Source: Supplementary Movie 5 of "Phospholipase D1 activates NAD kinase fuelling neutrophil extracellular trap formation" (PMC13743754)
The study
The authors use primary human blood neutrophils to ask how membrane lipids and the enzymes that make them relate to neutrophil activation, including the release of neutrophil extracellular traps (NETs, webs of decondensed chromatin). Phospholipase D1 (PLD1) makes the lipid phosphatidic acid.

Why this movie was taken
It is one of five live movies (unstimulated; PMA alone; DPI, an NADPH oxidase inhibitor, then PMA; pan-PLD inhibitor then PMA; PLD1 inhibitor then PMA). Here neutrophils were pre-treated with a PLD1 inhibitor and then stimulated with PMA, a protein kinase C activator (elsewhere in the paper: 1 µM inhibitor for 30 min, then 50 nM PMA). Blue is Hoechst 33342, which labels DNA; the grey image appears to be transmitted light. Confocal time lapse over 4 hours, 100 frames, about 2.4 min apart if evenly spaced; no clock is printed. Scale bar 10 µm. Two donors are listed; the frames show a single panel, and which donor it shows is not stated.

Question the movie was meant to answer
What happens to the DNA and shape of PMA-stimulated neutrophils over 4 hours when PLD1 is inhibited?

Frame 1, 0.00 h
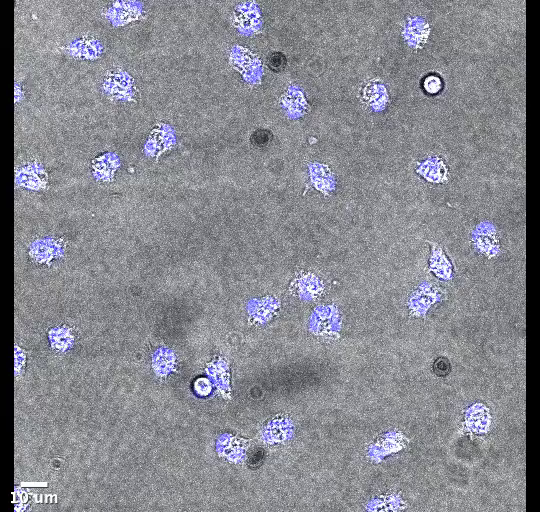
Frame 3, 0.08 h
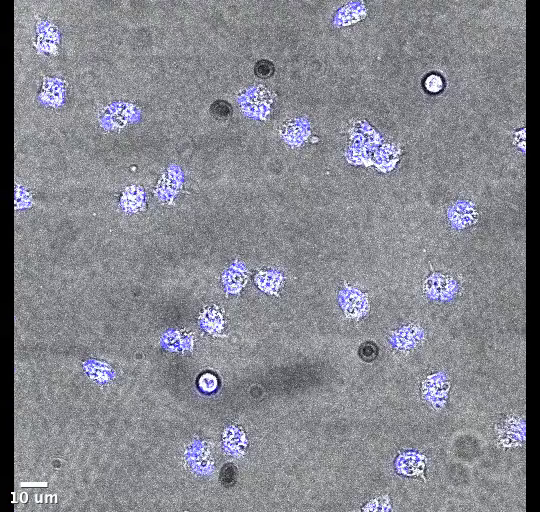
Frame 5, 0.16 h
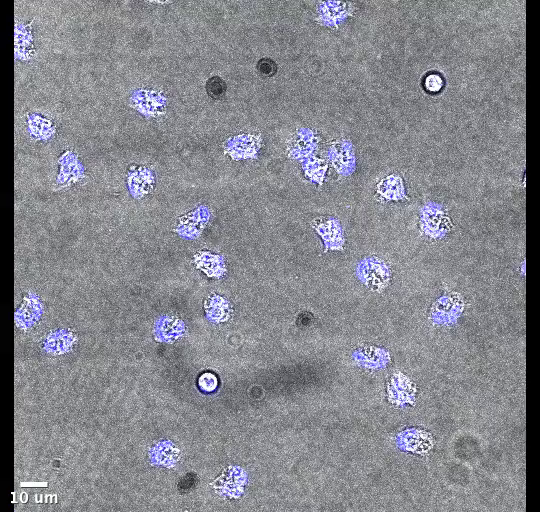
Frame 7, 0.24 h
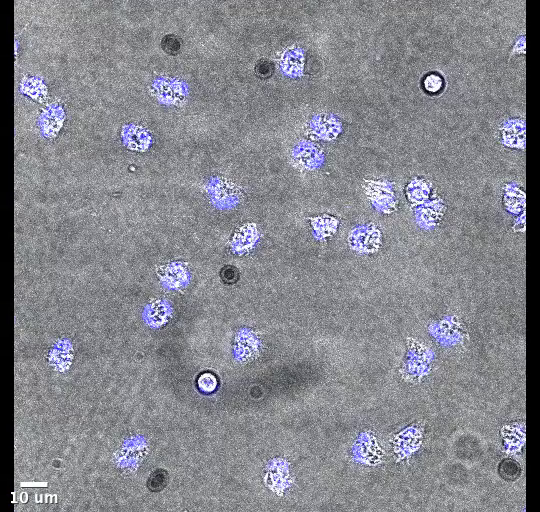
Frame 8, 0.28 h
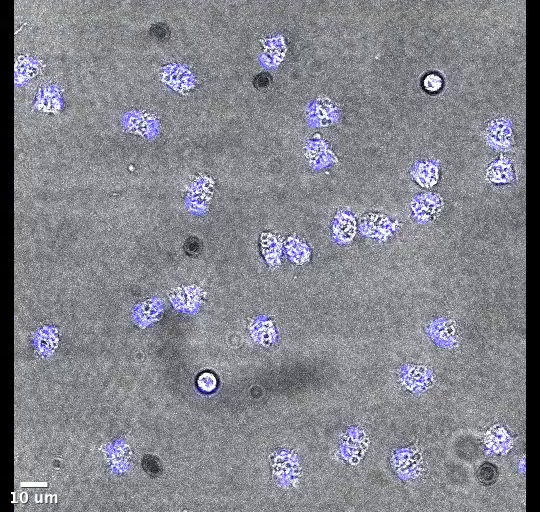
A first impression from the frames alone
PMA-treated neutrophils crawl for more than an hour, then stop cell by cell, when PLD1 is inhibited. Seen: about four-fifths of matched cells shift more than 4 µm per step in the first half hour, about half by 1.3–1.8 h, about a third near 2.4 h, and one in eight or fewer after that. In the companion PMA-alone movie cells are spread and nearly immobile from the start; unstimulated cells stay round and fixed. Inhibited cells therefore match neither control. Inference: PLD1-derived phosphatidic acid may help PMA lock neutrophils into firm spreading, an earlier and separate effect from chromatin release. The late drop after 2.4 h could be a delayed form of the same arrest. An inhibitor off-target effect or donor difference would look the same.

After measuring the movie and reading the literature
Inhibited neutrophils crawl, then gradually stop
In one filmed field, neutrophils given a PLD1 blocker before PMA crawled for over an hour and then gradually stopped, but other inhibitors also gave some crawling with different timing, so these films cannot say that PLD1 is the cause.

The tests that would establish the cause could not be run: no movie shows inhibitor alone, a PLD2 inhibitor, peroxide or lipid add-back, or a second field or donor. What follows is about one field per condition.

In the PLD1-inhibitor field the crawling and its decline are real. Of tracked steps, 375 of 487 exceeded 4 µm in the first 20 frames, 222 of 479 in the middle and 32 of 375 at the end. A matching-free overlap measure agrees. Debris and a dead cell stay put, and successive moves are persistent. Stops are asynchronous, but 11 restarts accompany 26 stops, so 'stop cell by cell' should not be read as permanent. PMA-alone and unstimulated cells scarcely move (about 1-2% of steps).

The first reader compared only these two controls. The other inhibitor movies change the meaning. With DPI, an NADPH oxidase blocker, cells start spread and nearly still (107 of 812 steps), then crawl (329 of 475 at the end). With the pan-PLD inhibitor, movement begins at 160 of 710 and falls to 11 of 620, the same direction as with the PLD1 inhibitor but far weaker. So 3 of 3 inhibitor movies move more than PMA alone, with no shared time course. Crawling under PMA is not peculiar to PLD1 inhibition.

My preferred reading, inferred and only about 40% likely, is that a weak or late oxidative burst postpones arrest. The paper reports reduced and delayed ROS with both PLD inhibitors, and earlier live imaging found human neutrophils stop by the time ROS peaks. Several results speak against it. DPI cells are still at first; pan-PLD cells are mostly still; PLD1-inhibited cells stop although fixed nuclei at 4 h remain near unstimulated size. Nuclear texture gave a mixed answer: slow cells were smoother mid-movie but rougher early, and early pan-PLD cells also went the other way. Late DPI movement may include detachment. Plain variation between fields, donors or start delays is almost as likely (35%). A direct PLD1 lipid lock remains possible (about 12%): early crawling is highest with PLD1i and PMA cells are still before their nuclei swell.

The passages, supplement text and Supplementary Figure 2 that I read contain no motility analysis; Supplementary Figures 3-9 and the main figures were not viewed as images. The nearest paper opened is PMC7448108, which already has PMA arrest and its link in time to ROS. What is left as new is a description of three inhibitor time courses, one field each. Tracking several fields per donor, with inhibitor alone and peroxide add-back, would settle most of it.

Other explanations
1) Field, well, donor or start-delay difference (about 35%). For: one field per condition; donor and delay unstated; the two PLD-inhibitor movies differ threefold in early moving steps (77% against 23%). Against: all four PMA wells contain spread cells, unlike unstimulated ones, so failure to add PMA is unlikely. Cannot be tested with these files.
2) Direct role of PLD1-made phosphatidic acid or PIP2 in firm spreading (about 12%). For: early crawling is highest with PLD1i and low with DPI; the paper finds PLD1i but not DPI lowers PIP2; PMA cells are still from frame 1, before their nuclei swell. Against: pan-PLDi should reproduce it and does so only weakly; DPI gives abundant later crawling though its effect on PLD activity is called modest.
3) Off-target effect of VU0359595, or residual PLD2 driving crawling when only PLD1 is blocked (about 11%). Fits PLD1i against pan-PLDi; no PLD2-inhibitor movie exists, so untested.
4) Imaging artefact, stage drift or passive flow (about 2%): contradicted by debris, dead cell, persistence and two independent measures.

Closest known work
Nearest, PMC7448108 (opened by passages): live human neutrophils in an fMLP gradient with 0.1-10 nM PMA. Same: PMA cuts migration (track length -79% at 10 nM) and the order is migrate, stop around the ROS peak, nuclear swelling, NET. Differs: collagen gel with chemoattractant, PKC inhibitor H7; no PLD inhibitor or DPI in the passages read. Left as new: the time courses of movement under PLD1i, pan-PLDi and DPI with PMA, in one field each.
PMC12583085 (opened by passages): mouse PLD1 promotes ROS and NETs; Pld1-null lung neutrophil infiltration comparable to wild type, and it cites work that PLD1 blockade does not grossly impair migration or adhesion. Differs: no PMA motility tracking in passages read.
PMC3557251 (opened by passages): PLD1/PLD2-null mice, disturbed F-actin and neutrophil migration. Differs: loss disturbs migration; no PMA arrest.
PMC10418979 and PMC4900667: abstracts only; cell flattening before NETosis, and PLD2/mTORC2 limiting actin in migrating neutrophils. Norton 2011 (PMC3104032) and Su 2009 (PMC2684902, a PLD inhibitor altering spreading and chemotaxis) were seen only as reference titles, not opened; either may come closer.

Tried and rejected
Drift, repeated frames and flow: rejected. Segmentation or matching error: nearest-centroid bound, optimal matching, overlap and three cutoffs agree. PLD1-only reading: weakened by the DPI and pan-PLD movies. Link between stopping and nuclear smoothing: mixed, reversed in the early PLD1i and pan-PLDi frames, so dropped as support. The single-channel view retains transmitted light, so nuclear shape was not measured cleanly. Could not be run: inhibitor alone, PLD2 inhibitor, add-back, further fields or donors.

